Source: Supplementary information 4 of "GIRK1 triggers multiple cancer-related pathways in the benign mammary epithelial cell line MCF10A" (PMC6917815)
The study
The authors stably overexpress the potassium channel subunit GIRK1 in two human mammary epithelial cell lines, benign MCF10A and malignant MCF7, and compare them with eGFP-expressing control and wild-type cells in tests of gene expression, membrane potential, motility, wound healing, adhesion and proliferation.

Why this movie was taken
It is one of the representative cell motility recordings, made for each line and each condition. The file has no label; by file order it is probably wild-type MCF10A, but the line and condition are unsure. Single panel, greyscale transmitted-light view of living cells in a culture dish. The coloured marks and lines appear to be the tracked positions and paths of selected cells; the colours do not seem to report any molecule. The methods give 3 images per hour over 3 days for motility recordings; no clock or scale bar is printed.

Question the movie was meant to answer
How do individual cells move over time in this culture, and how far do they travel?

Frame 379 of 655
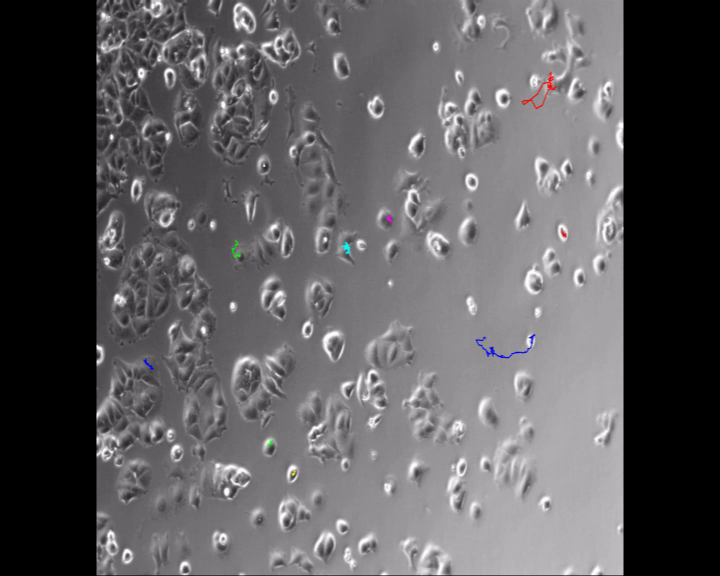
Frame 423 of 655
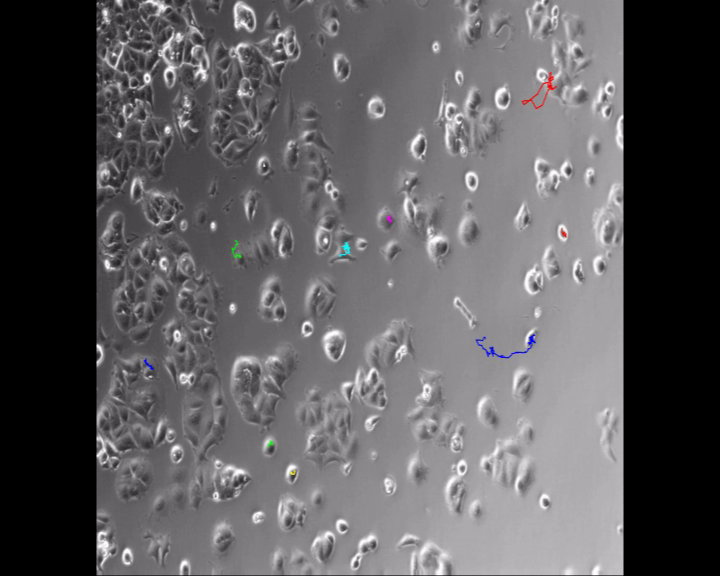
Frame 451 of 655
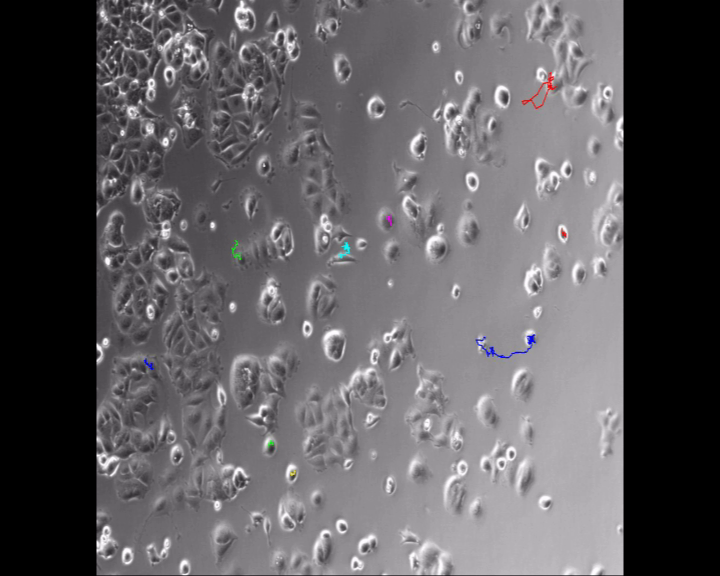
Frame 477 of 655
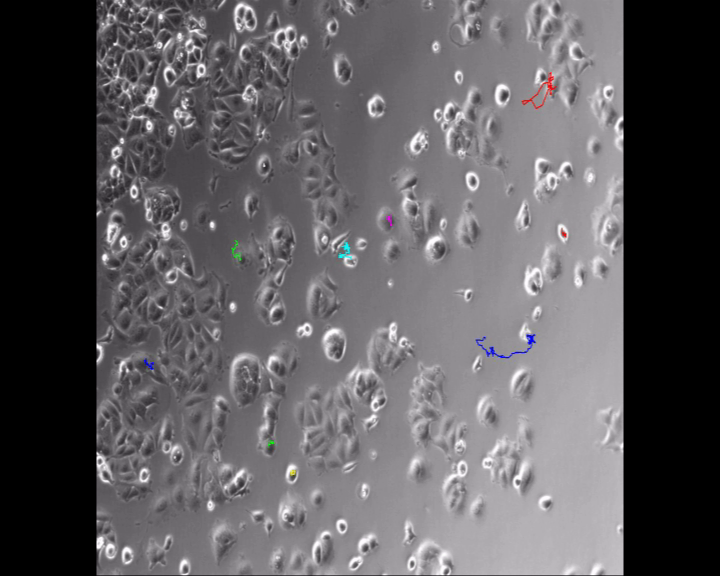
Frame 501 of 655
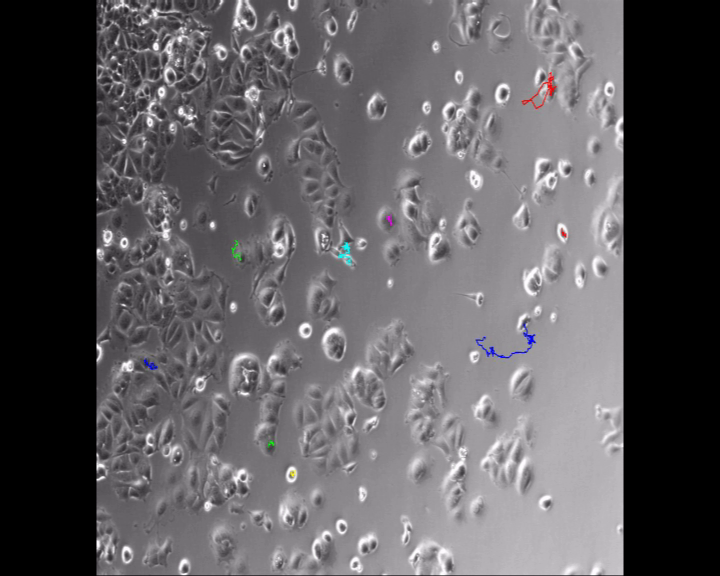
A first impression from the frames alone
An epithelial bay stays open: the left sheet thickens in cells but its edge nearly stops. Seen: the left sheet's edge facing this bay stands at almost the same place from about frame 374 to 655, although cells behind it become smaller and more crowded. Elsewhere flat cells close comparable gaps, for example between the upper-left group and the elongated island (541-559). A long probe into the bay (624-627) withdraws by 638. Established: free space normally triggers lamella formation and gap closure in epithelia. Inference: this front may be held by a tensioned edge, by a locally poor or modified substrate, or by the column of bright bodies along it. The isolated cells and shed pieces inside the bay are also nearly stationary, which favours a substrate effect or a shared local signal.

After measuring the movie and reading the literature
A stretch of cell-sheet edge barely moves
Part of a cell sheet's edge stays almost still beside bare dish for about a day while the ground behind it fills with cells, but about half of the other free edges measured in the same dish move as little.

The tests that would show why this edge is still (actin and myosin staining, cutting the edge, probing the substrate) cannot be run on the movie. What can be tested is whether the edge is unusually still.

The movie shows small epithelial colonies growing and merging over about three days. A bay of bare dish remains between the left sheet, an upper-left group and an elongated island. The first reader saw its left edge stand still from frame 374 to 655 while the sheet behind it filled.

Half of this is seen. The upper half of the edge is nearly still: kymographs are close to vertical, the boundary at y=190 and y=250 moves 1-2 pixels, and 3 of 3 arcs advance 7 pixels or less by frame 593. The stage does not drift. The lower half moves: 4 of 4 arcs advance 19.5-25 pixels into the same bay, then it stalls late and its front thins. Also, at frame 373 the upper "sheet" was separate clusters, and the ground between them filled later. A count of cell bodies did not confirm crowding, but it lacked a positive control.

The still stretch is within the range of other margins. With image borders excluded, 48 of 83 other arcs, and 15 of 30 flat ones, also move 7 pixels or less over the same frames. The same measure finds motion elsewhere: 27 of the 83 advance 10 pixels or more. This meets the first reader's refutation test for the bay as a whole (median 10 pixels by frame 593, against 6 elsewhere). It does so less cleanly for the upper edge, which is slower than the average margin (mean 1.8 against 5.34 pixels, frames 337-497) and than the nearby island edge (6.9). It is one slow site among many.

In SI3, 29 of 49 arcs move 7 pixels or less. Earlier SI3 numbers included the image border and are withdrawn. SI6 could not be measured, so the repeat rests on one movie.

The best account is ordinary patchy growth of a poorly motile line, about 75% likely; the cause is inferred. SI5 resembles the paper's MCF7-GIRK1 wound, so this movie may be MCF7, but it has no label. A cable is possible, since the edge becomes smooth, but concave edges with cables are reported to move faster. A poor substrate is weakened by the advancing lower edge, though a small patch is not excluded.

The motility and wound figures (Figs 4-8) plot cell tracks, speeds and scratch closure, not such bays. Uneven edge advance in MCF7 sheets is published (PMC4831833). Interest is low.

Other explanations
Needed tests for all local-brake rivals (actin/phospho-myosin stain, edge cut, substrate stain or replating) cannot be run on this movie. 1. Tensioned cable at the concave upper edge (about 9%). For: smooth edge at frames 577-655. Against: in MDCK, concave edges with cables move faster, not slower; an MCF7 study reports no contractile ring in MCF7 sheets (abstract; applies only if this is MCF7); the edge was already still as a separate cluster's side. 2. Locally poor substrate (about 9%). For: still bodies and debris; slower than the mean. Against: 4 of 4 lower arcs advance into the same bay; a smaller bad patch is not excluded. 3. Bright bodies block advance (about 6%). For: they sit on the still edge. Against: at y=165 the edge is still before many bodies appear. 4. Drift or measurement artefact (about 1%): drift 0 px, and the same measure finds motion next door.

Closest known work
Nearest: PMC4831833 (opened by keyword). Same: MCF7 and MDCK monolayer edges advance at different speeds by local geometry, rising, levelling and then falling. Differs: stencil-released sheets, not merging colonies. PMC4510701 (opened by keyword). Same: uneven edge advance; regions protruding into a gap halt until neighbours catch up. Differs: MDCK, designed gaps, actin imaged, and there concave edges are the fast ones, which does not match a still concave edge. PMC4309897 and PMC12527913: search entries only, not opened. Left as new: only this single descriptive example (1 site in 1 movie) of a still stretch beside a merging colony, with no tested cause.

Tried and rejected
The first SI3 margin statistics are withdrawn: a check's picture shows arcs counted along the image border; a check excludes borders in both movies. First segmentation run gave no output. Blob counting showed no density change, without a positive control. Bay bare area biased at late frames. Isolated-cell comparison had no bay cases. SI6 edges: too few points. Curvature against advance (Spearman -0.38) used non-independent pixels and an unchecked curvature measure.

